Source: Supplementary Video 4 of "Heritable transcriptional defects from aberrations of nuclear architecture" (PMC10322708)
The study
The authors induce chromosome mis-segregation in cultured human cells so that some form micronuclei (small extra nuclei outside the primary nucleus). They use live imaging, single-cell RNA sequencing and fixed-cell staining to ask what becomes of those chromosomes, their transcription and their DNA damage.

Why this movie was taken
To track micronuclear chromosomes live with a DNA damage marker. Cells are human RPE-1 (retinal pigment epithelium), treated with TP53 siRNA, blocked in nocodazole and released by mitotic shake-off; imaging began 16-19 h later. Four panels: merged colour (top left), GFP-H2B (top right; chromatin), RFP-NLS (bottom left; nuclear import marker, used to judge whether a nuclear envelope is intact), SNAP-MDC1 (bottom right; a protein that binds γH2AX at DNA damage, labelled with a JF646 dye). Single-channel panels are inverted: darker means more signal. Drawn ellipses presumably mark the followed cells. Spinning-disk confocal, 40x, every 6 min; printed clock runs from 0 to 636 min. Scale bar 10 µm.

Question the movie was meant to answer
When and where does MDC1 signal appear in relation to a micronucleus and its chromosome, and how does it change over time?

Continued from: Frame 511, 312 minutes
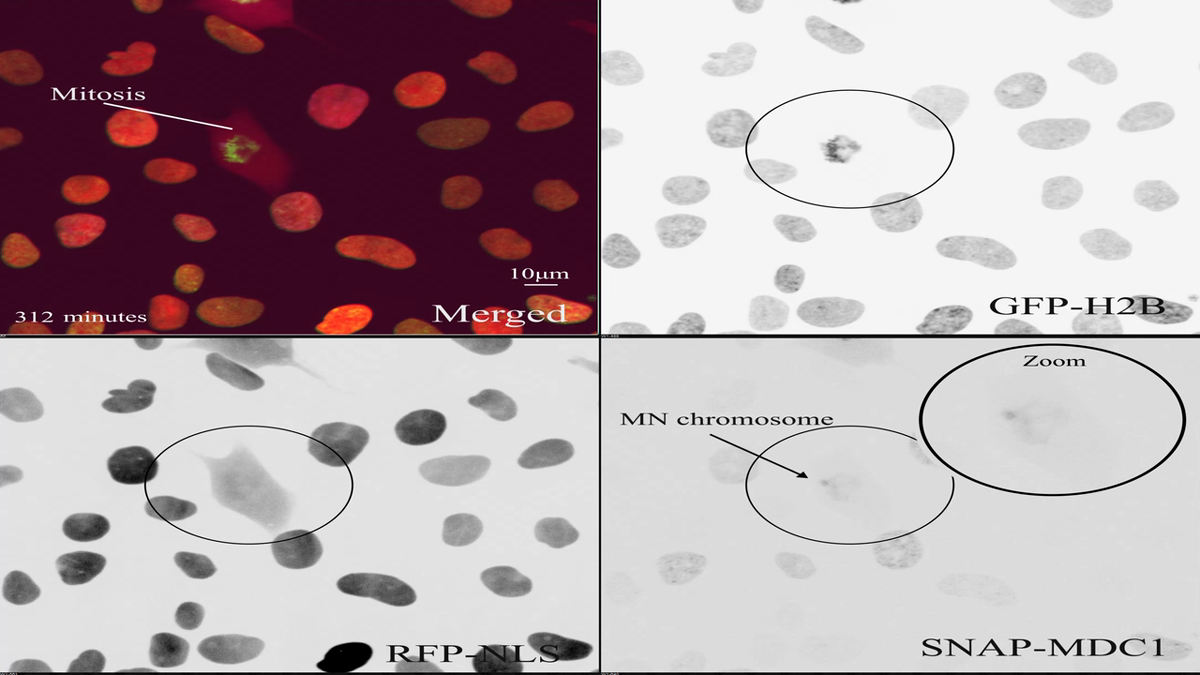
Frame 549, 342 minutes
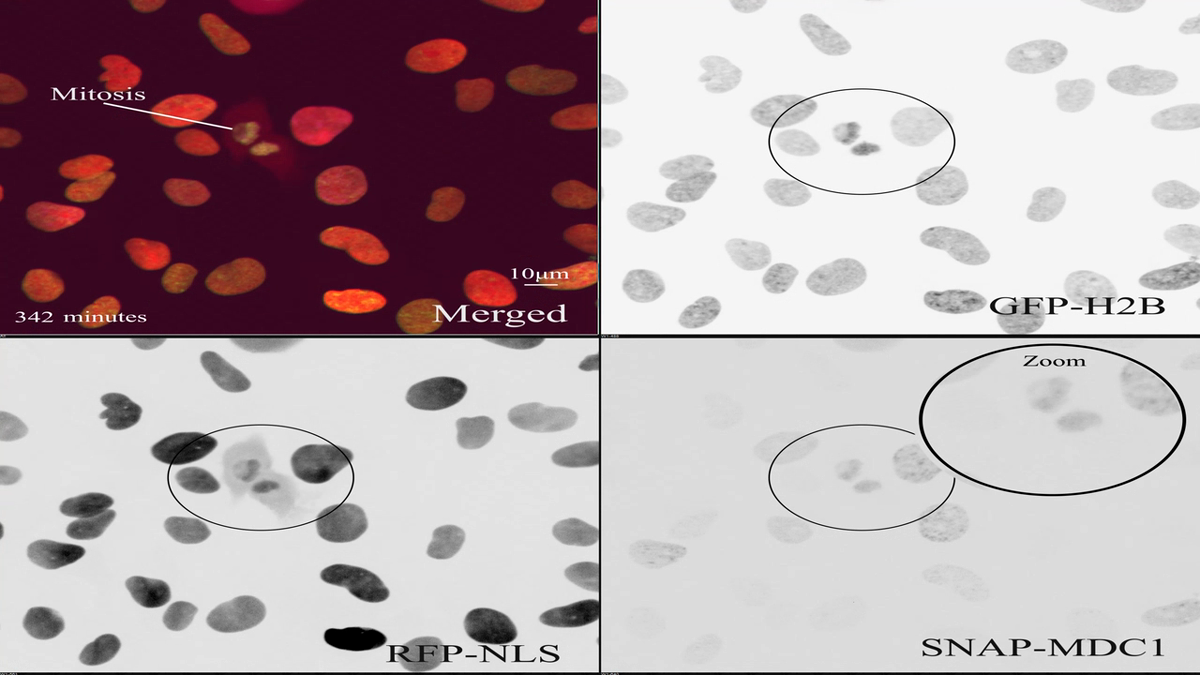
The circled cell aligns and segregates its chromosomes and begins rebuilding two nuclei, and the chromosome from the ruptured micronucleus is apparently carried into one of them. Its H2B gathers into a rough plate by 312 minutes, tightens through 318 to a metaphase plate at 324 and has split into two masses by 330. No separate lagging H2B body is resolved, so that chromosome probably moved with the others, either attached to the spindle itself or tethered to them. By 342 RFP-NLS is concentrating in both masses while cytoplasmic haze remains, so import is resuming as new envelopes close.

The MDC1 focus persists to 312, when it is a short bright streak at one end of the forming plate, nearly three times the level on the other chromosomes. From 318 it becomes hard to separate from fainter MDC1 along the plate, as if the chromosome has been drawn into it or out of the focal plane. At 330 the authors place the chromosome in one of the two masses, where MDC1 looks stronger, although the sister mass is blurrier. By 342 MDC1 fills both new nuclei without a clearly distinct focus. Either the mark has weakened or MDC1 returning to the nuclei is masking it; loss of signal would not prove repair.

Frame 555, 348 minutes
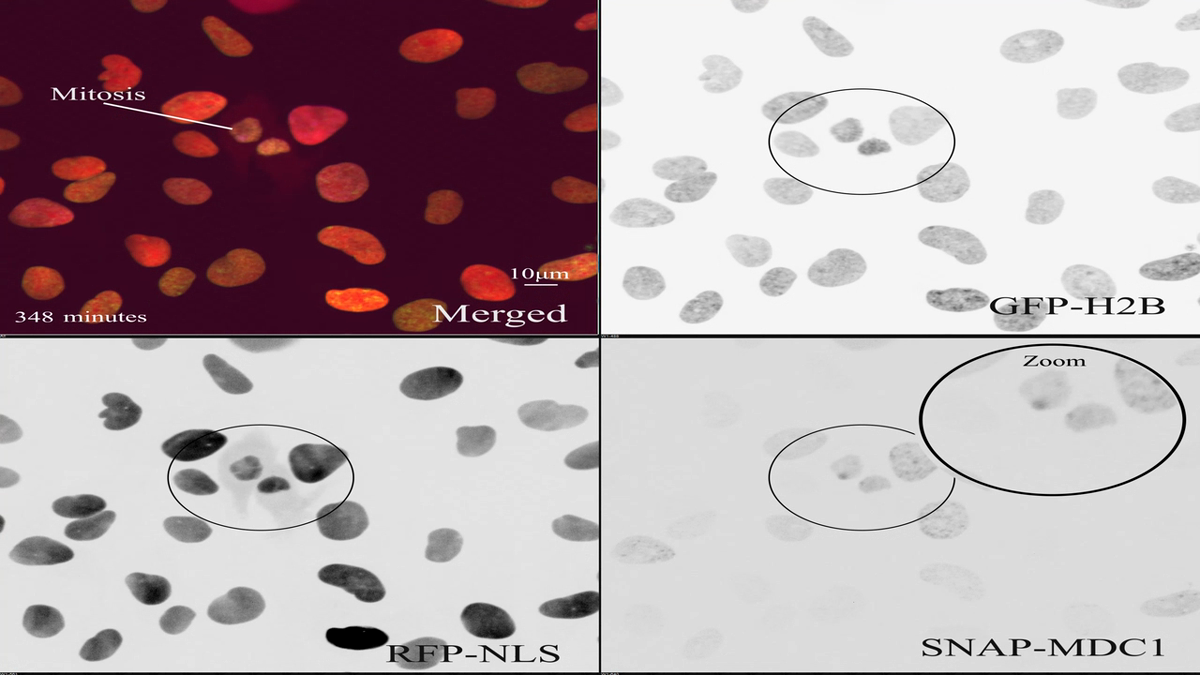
The dividing cell's daughters continue rebuilding their nuclei, and a distinct MDC1 focus now stands out in one of them, so damage marking apparently survives mitosis or re-forms at once. RFP-NLS becomes denser in both nuclei as the cytoplasmic haze thins, showing that their new envelopes are importing and retaining protein, while their H2B softens slightly as chromatin begins to decondense. MDC1 is concentrated at one edge of the rounder daughter. The sister has only a weaker thickening at one end, which is not clearly a focus.

The focus probably marks the chromosome from the ruptured micronucleus, although it was not continuously resolved through anaphase. Its reappearance makes complete repair unlikely and favours temporary masking by compact chromatin or focal position. Renewed MDC1 import could also be strengthening the mark on persistent γH2AX. In other work, full break signalling resumes at mitotic exit as CDK1 activity falls. One time point cannot yet show that the focus is stable.

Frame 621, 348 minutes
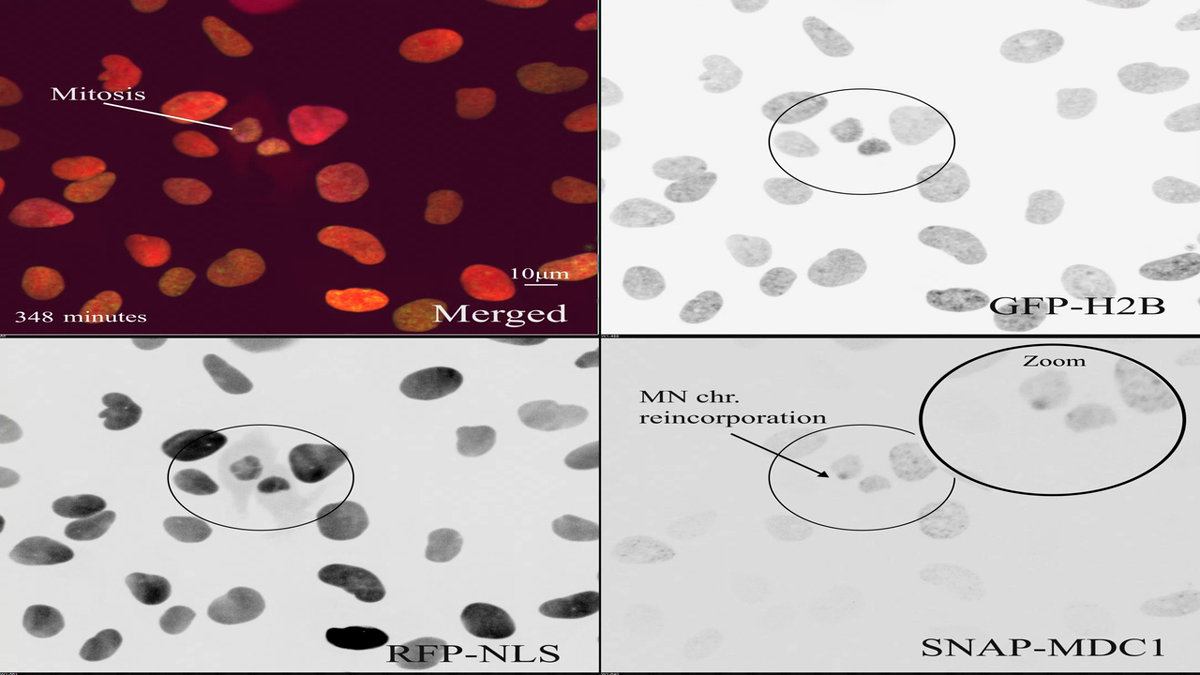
The system has not moved on: the movie is paused at 348 minutes, so the focus has not yet been shown to persist. The authors now mark it as the micronuclear chromosome reincorporated into a daughter nucleus, which agrees with the identity I inferred, although that still rests on tracking through an anaphase in which the focus was not continuously resolved.

At this time point, the rounder daughter holds the MDC1 focus at its edge, with no separate H2B body beside it, and its nucleus has concentrated RFP-NLS. The chromosome has thus probably regained a working envelope by joining the main chromatin, while its damage mark stays confined to one territory. The sister has no equally distinct focus, suggesting unequal inheritance. In other work, ruptured micronuclei replicate poorly, so there may have been little marked chromatin to share, or both chromatids may have gone one way. Later frames must show whether the mark resolves.

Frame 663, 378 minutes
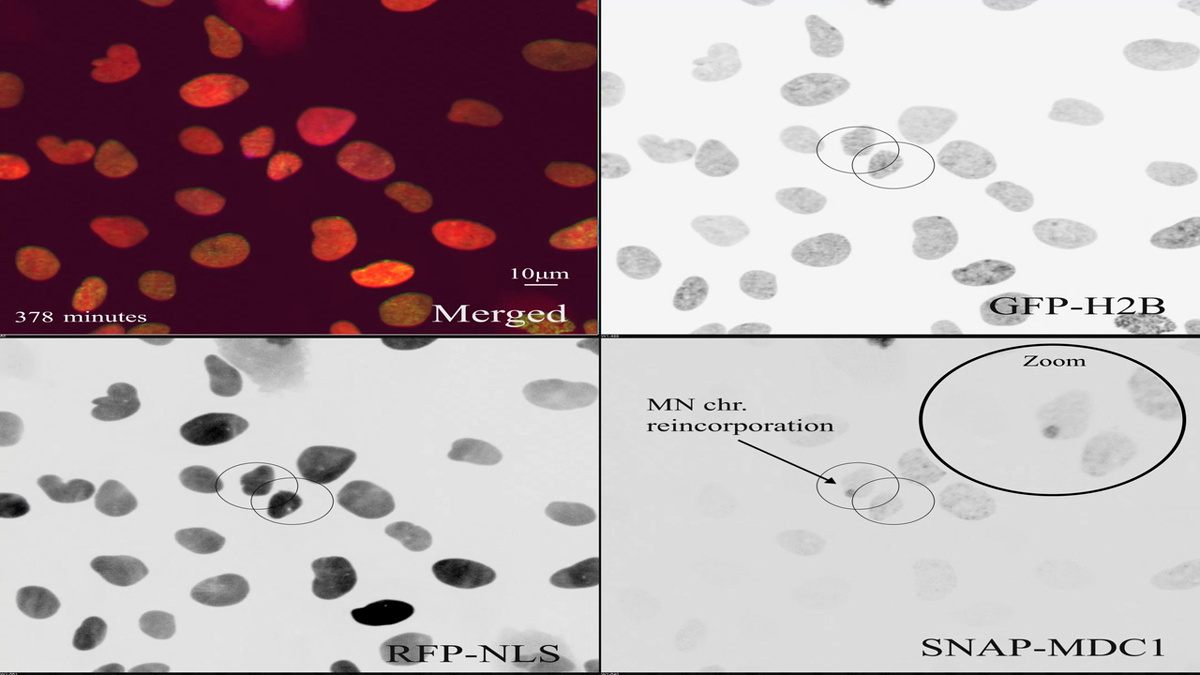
The daughters complete nuclear rebuilding, and the MDC1 focus proves stable, so the damage mark on the presumed micronuclear chromosome is carried into early G1. The last RFP-NLS haze clears by about 360 minutes and both nuclei then hold the reporter densely, while H2B spreads and softens as the chromatin decondenses and the nuclei expand. Both remain somewhat lobed.

One daughter keeps a single compact MDC1 focus at its edge at every time point from 348 to 378 minutes, and the focus itself strengthens by about half by 372, as nuclear MDC1 is re-imported. RFP-NLS extends into the lobe bearing it, supporting reincorporation rather than a new leaky micronucleus. The sister has only a few small, weak puncta on the side facing the marked daughter, so inheritance looks strongly unequal though not necessarily exclusive.

A strengthening focus argues against rapid repair or a brief import artefact. In other work, fragments of damaged micronuclear chromosomes are clustered through mitosis by CIP2A–TOPBP1 and mostly pass to a single daughter [PMC10307639], which could keep the damage in one territory here; the movie does not show fragmentation.

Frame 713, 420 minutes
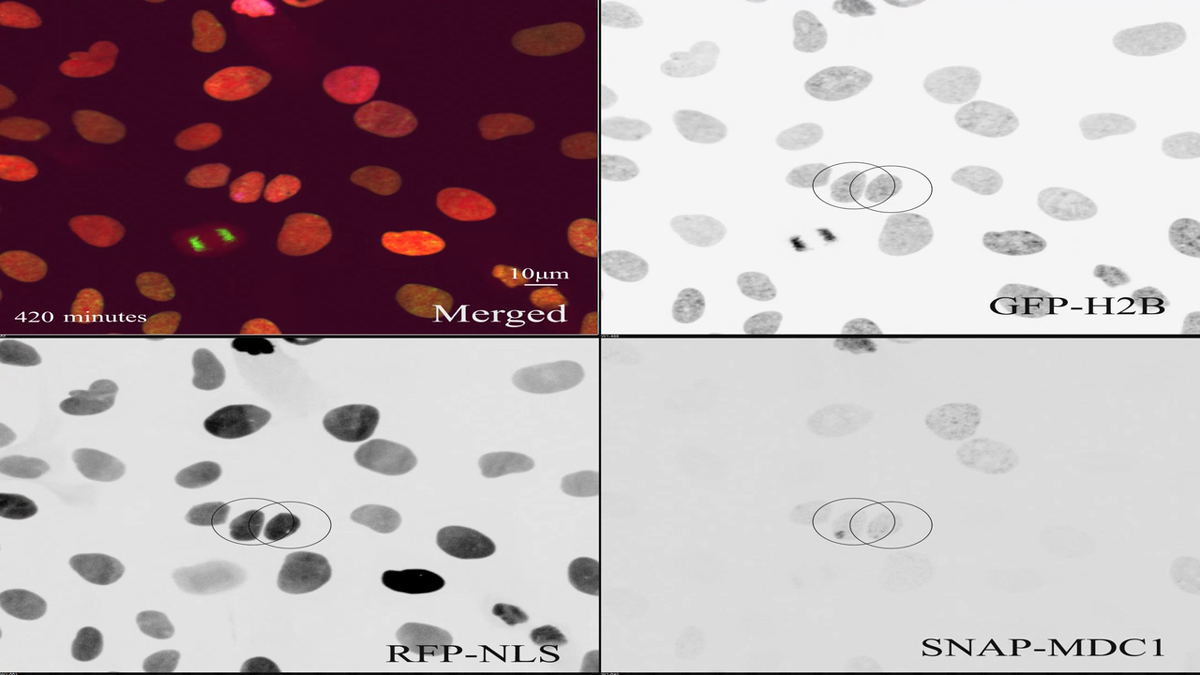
The marked daughter settles further into G1 without resolving its damage. A single strong MDC1 focus stays at the edge of its nucleus through 420 minutes, over an hour after it reappeared at mitotic exit. The sister carries about three small, much weaker MDC1 puncta on the side facing it. They could be a minor share of the marked chromatin or ordinary G1 lesions; damage left from replication stress in the mother often appears symmetrically in both daughters [PMC5751214], so the large asymmetry sets the main focus apart. Both daughter nuclei become smoother and more oval and stay filled with RFP-NLS, with no separate H2B body. The presumed micronuclear chromosome thus remains inside a working envelope, and access to nuclear repair factors has not been enough to clear its mark. Extensive or clustered breaks could explain this, as could a chromatin state that keeps recruiting MDC1 after repair.

A neighbour shows that division continues at normal speed nearby. Its chromatin is condensed and RFP-NLS is leaking out at about 402 minutes; its chromosomes are unaligned at 408, form a plate at 414 and have separated by 420. Another cell goes from a plate at about 390 to anaphase at 396, and its two nuclei have imported RFP-NLS by 420. Neither shows a comparable MDC1 focus, though weak MDC1 expression may hide one.

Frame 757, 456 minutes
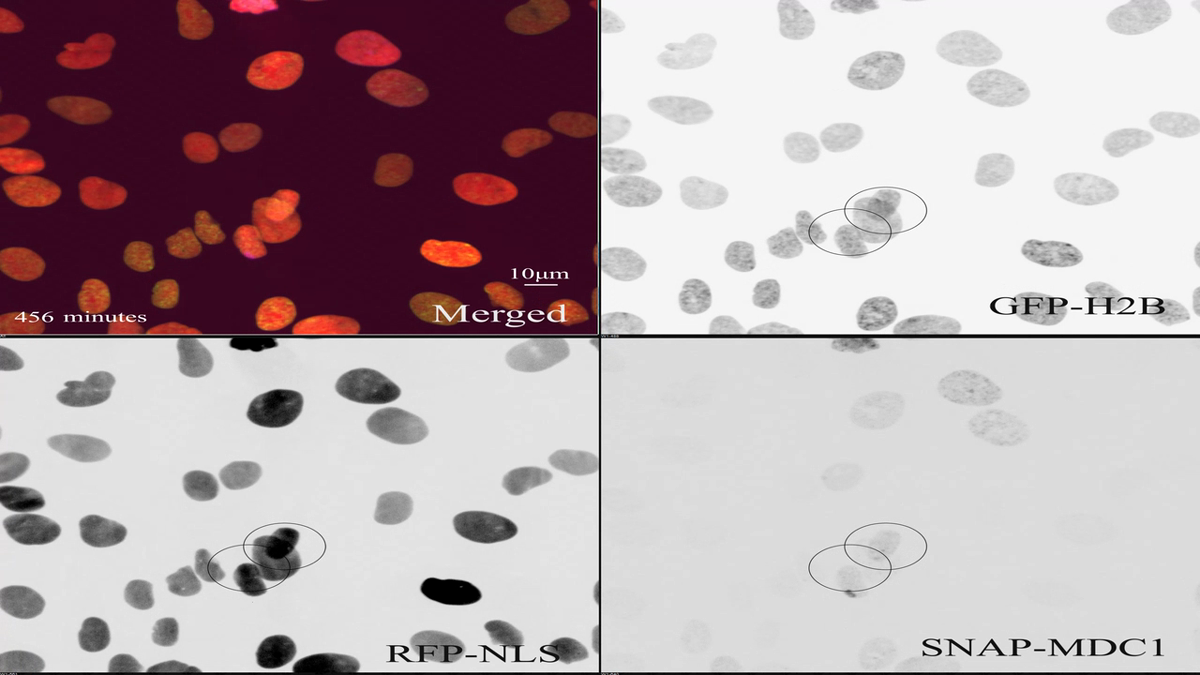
The marked daughter carries its damage focus further into G1 without resolving it, now almost two hours after the focus reappeared at mitotic exit. MDC1 stays in one compact spot at the nuclear edge while the two daughters move apart, most clearly after 444 minutes, and the nucleus becomes more elongated and notched, probably under cytoskeletal forces as the cells spread and migrate. That the spot travels with the nucleus and stays peripheral fits a single chromosome territory held in place, rather than a mobile MDC1 cluster. RFP-NLS remains concentrated, so nuclear reshaping has not breached the envelope.

The sister keeps its two or three small, weak MDC1 puncta near one edge, so these too are stable sites rather than passing grain, though far weaker than the main focus. It now overlaps a larger neighbouring nucleus, so its denser H2B and RFP-NLS there reflect summed signal rather than condensation.

The neighbour in anaphase at 420 begins importing RFP-NLS by about 432 minutes and has two filled nuclei by 438, without a visible MDC1 focus, though its MDC1 is very weak.

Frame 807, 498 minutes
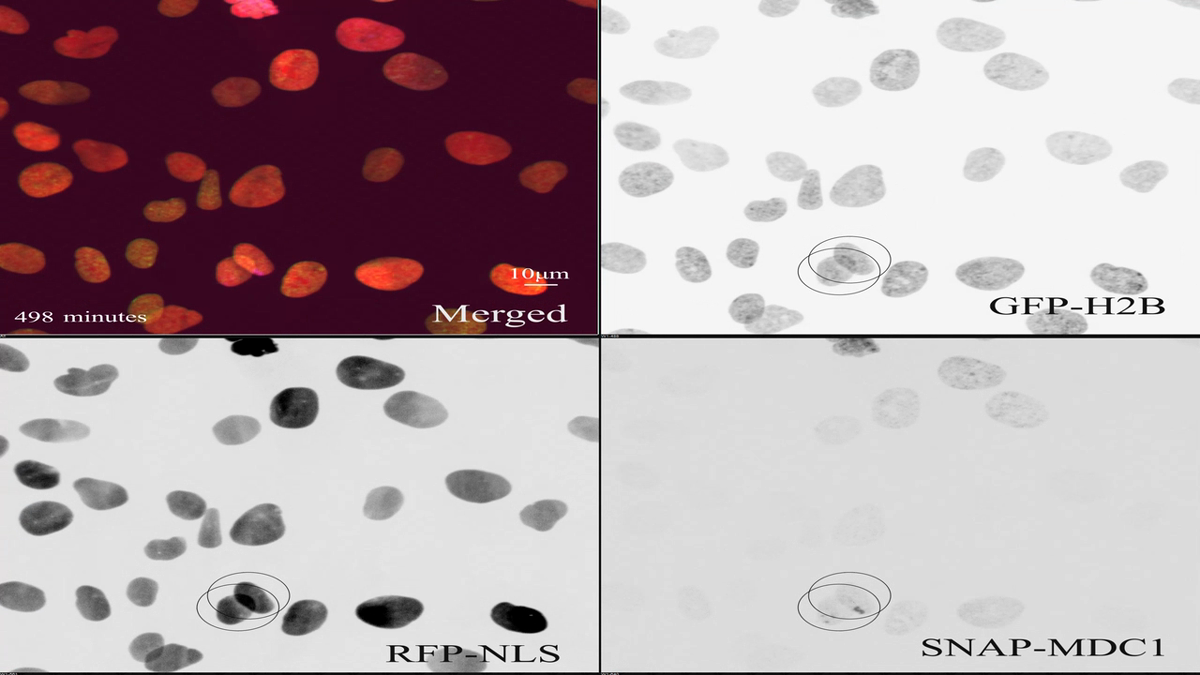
The marked daughter still has not cleared its damage, about two and a half hours after the MDC1 focus reappeared at mitotic exit. Both daughters are migrating: the sister moves off the larger neighbouring nucleus from about 474 minutes, which supports the earlier reading that its extra density was summed signal. The sisters then overlap each other, almost completely by 492, and begin to separate again at 498. The strong focus stays compact throughout and now sits near the tip of the more elongated nucleus, suggesting that the daughters have slid past one another.

RFP-NLS stays nuclear in both, with no cytoplasmic haze, so crowding and reshaping have not breached either envelope. The sister's small MDC1 puncta remain visible through most of the passage and lie toward the edge of the other nucleus at 498. Each daughter can therefore be followed by its own pattern, one strong focus or a few weak puncta, although the near-complete overlap leaves the assignment briefly less certain. The puncta may be a minor share of the marked chromatin or small unrelated lesions. The main mark's persistence favours slow repair or a lasting chromatin change, which MDC1 alone cannot distinguish.

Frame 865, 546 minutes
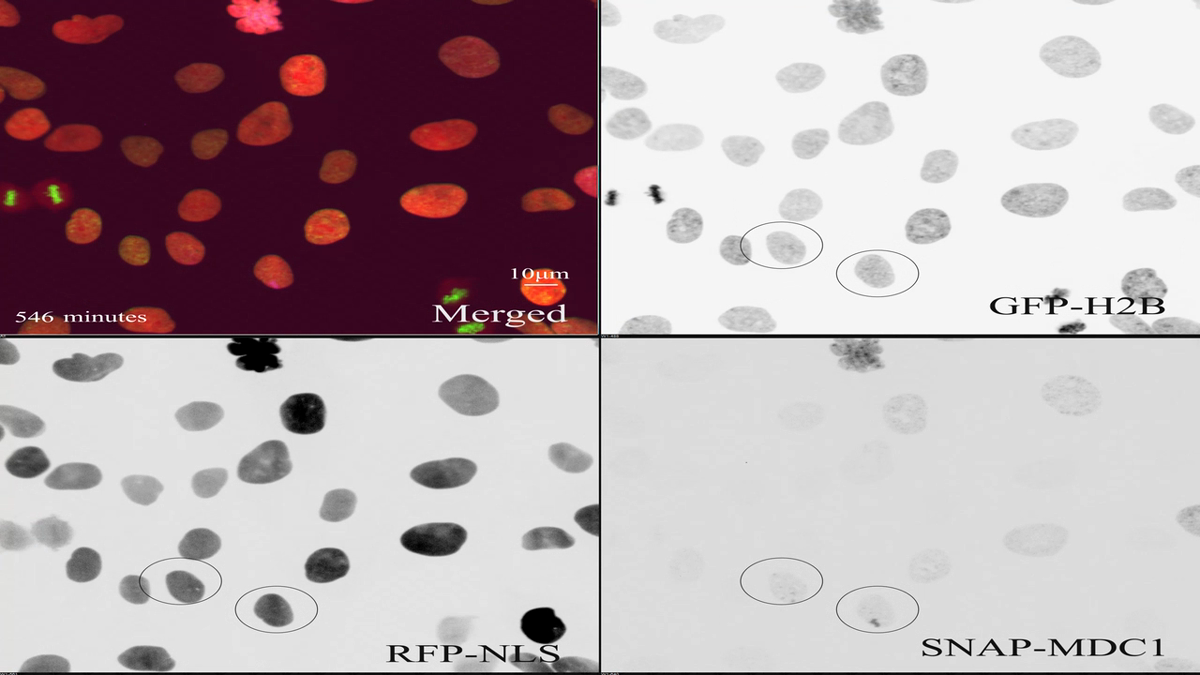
The marked daughter keeps its damage focus in G1, now more than three hours after it reappeared at mitotic exit. The sisters slide off each other by 504 minutes and are well apart by 546, which removes the overlap uncertainty: the strong MDC1 focus lies at the edge of one nucleus only. The sister keeps two or three discrete, weak puncta near one edge, together roughly a fifth of the main focus at about 516 minutes. Inheritance therefore looks strongly unequal, but the persistence of these puncta keeps open a minor share of marked chromatin in the sister. They could also be unrelated G1 lesions, since similarly weak puncta occur in other nuclei. At 546 the main focus looks slightly irregular, perhaps several adjacent sites within one chromosome territory, though it is near the resolution limit.

Both daughters retain nuclear RFP-NLS, so the damage persists without visible envelope failure and is not explained by ongoing rupture. Slow repair or lasting γH2AX-marked chromatin remains likely.

Two neighbours meanwhile reach anaphase by 546 after condensing their chromatin and dispersing RFP-NLS. Neither shows a comparable focus, though their MDC1 is too weak to exclude one.

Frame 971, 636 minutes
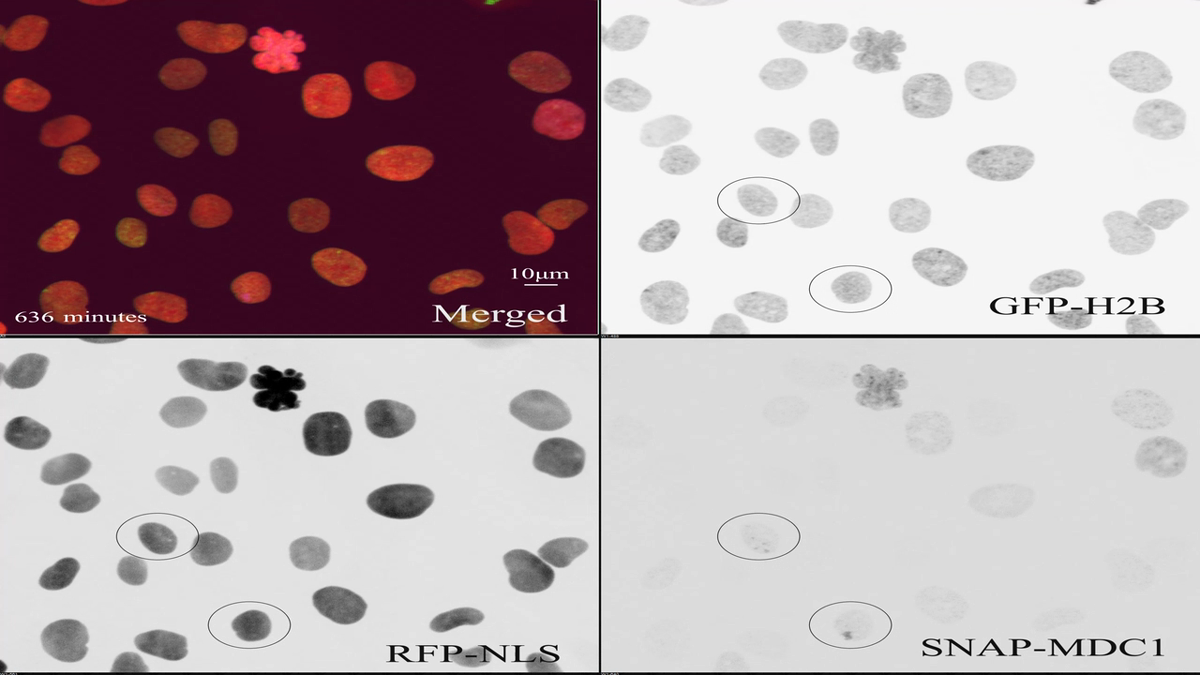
The marked daughter ends the movie still carrying its damage focus, almost five hours after the focus reappeared at mitotic exit. MDC1 remains concentrated at one edge of the nucleus through 636 minutes, with only a slight late weakening, even as the daughters migrate and this nucleus becomes rounder. Its RFP-NLS stays nuclear, so a retained envelope and access to nuclear repair factors have not cleared the mark. The sister still has its few weak MDC1 puncta near one edge, as it has for hours, so inheritance looks strongly unequal, though a minor share of marked chromatin cannot be excluded.

Across the movie, MDC1 formed no focus on the micronucleus in interphase: a faint, even signal before rupture dropped to a trace afterwards. A focus appeared at mitotic entry and then persisted in a daughter nucleus. Poor MDC1 access before mitosis fits this order, but damage made at mitotic entry also remains possible. The lasting mark could be unrepaired breaks or a chromatin state that outlives them.

The neighbours in anaphase at 546 are refilling their nuclei with RFP-NLS by 564, again without comparable foci, though their MDC1 is very weak.

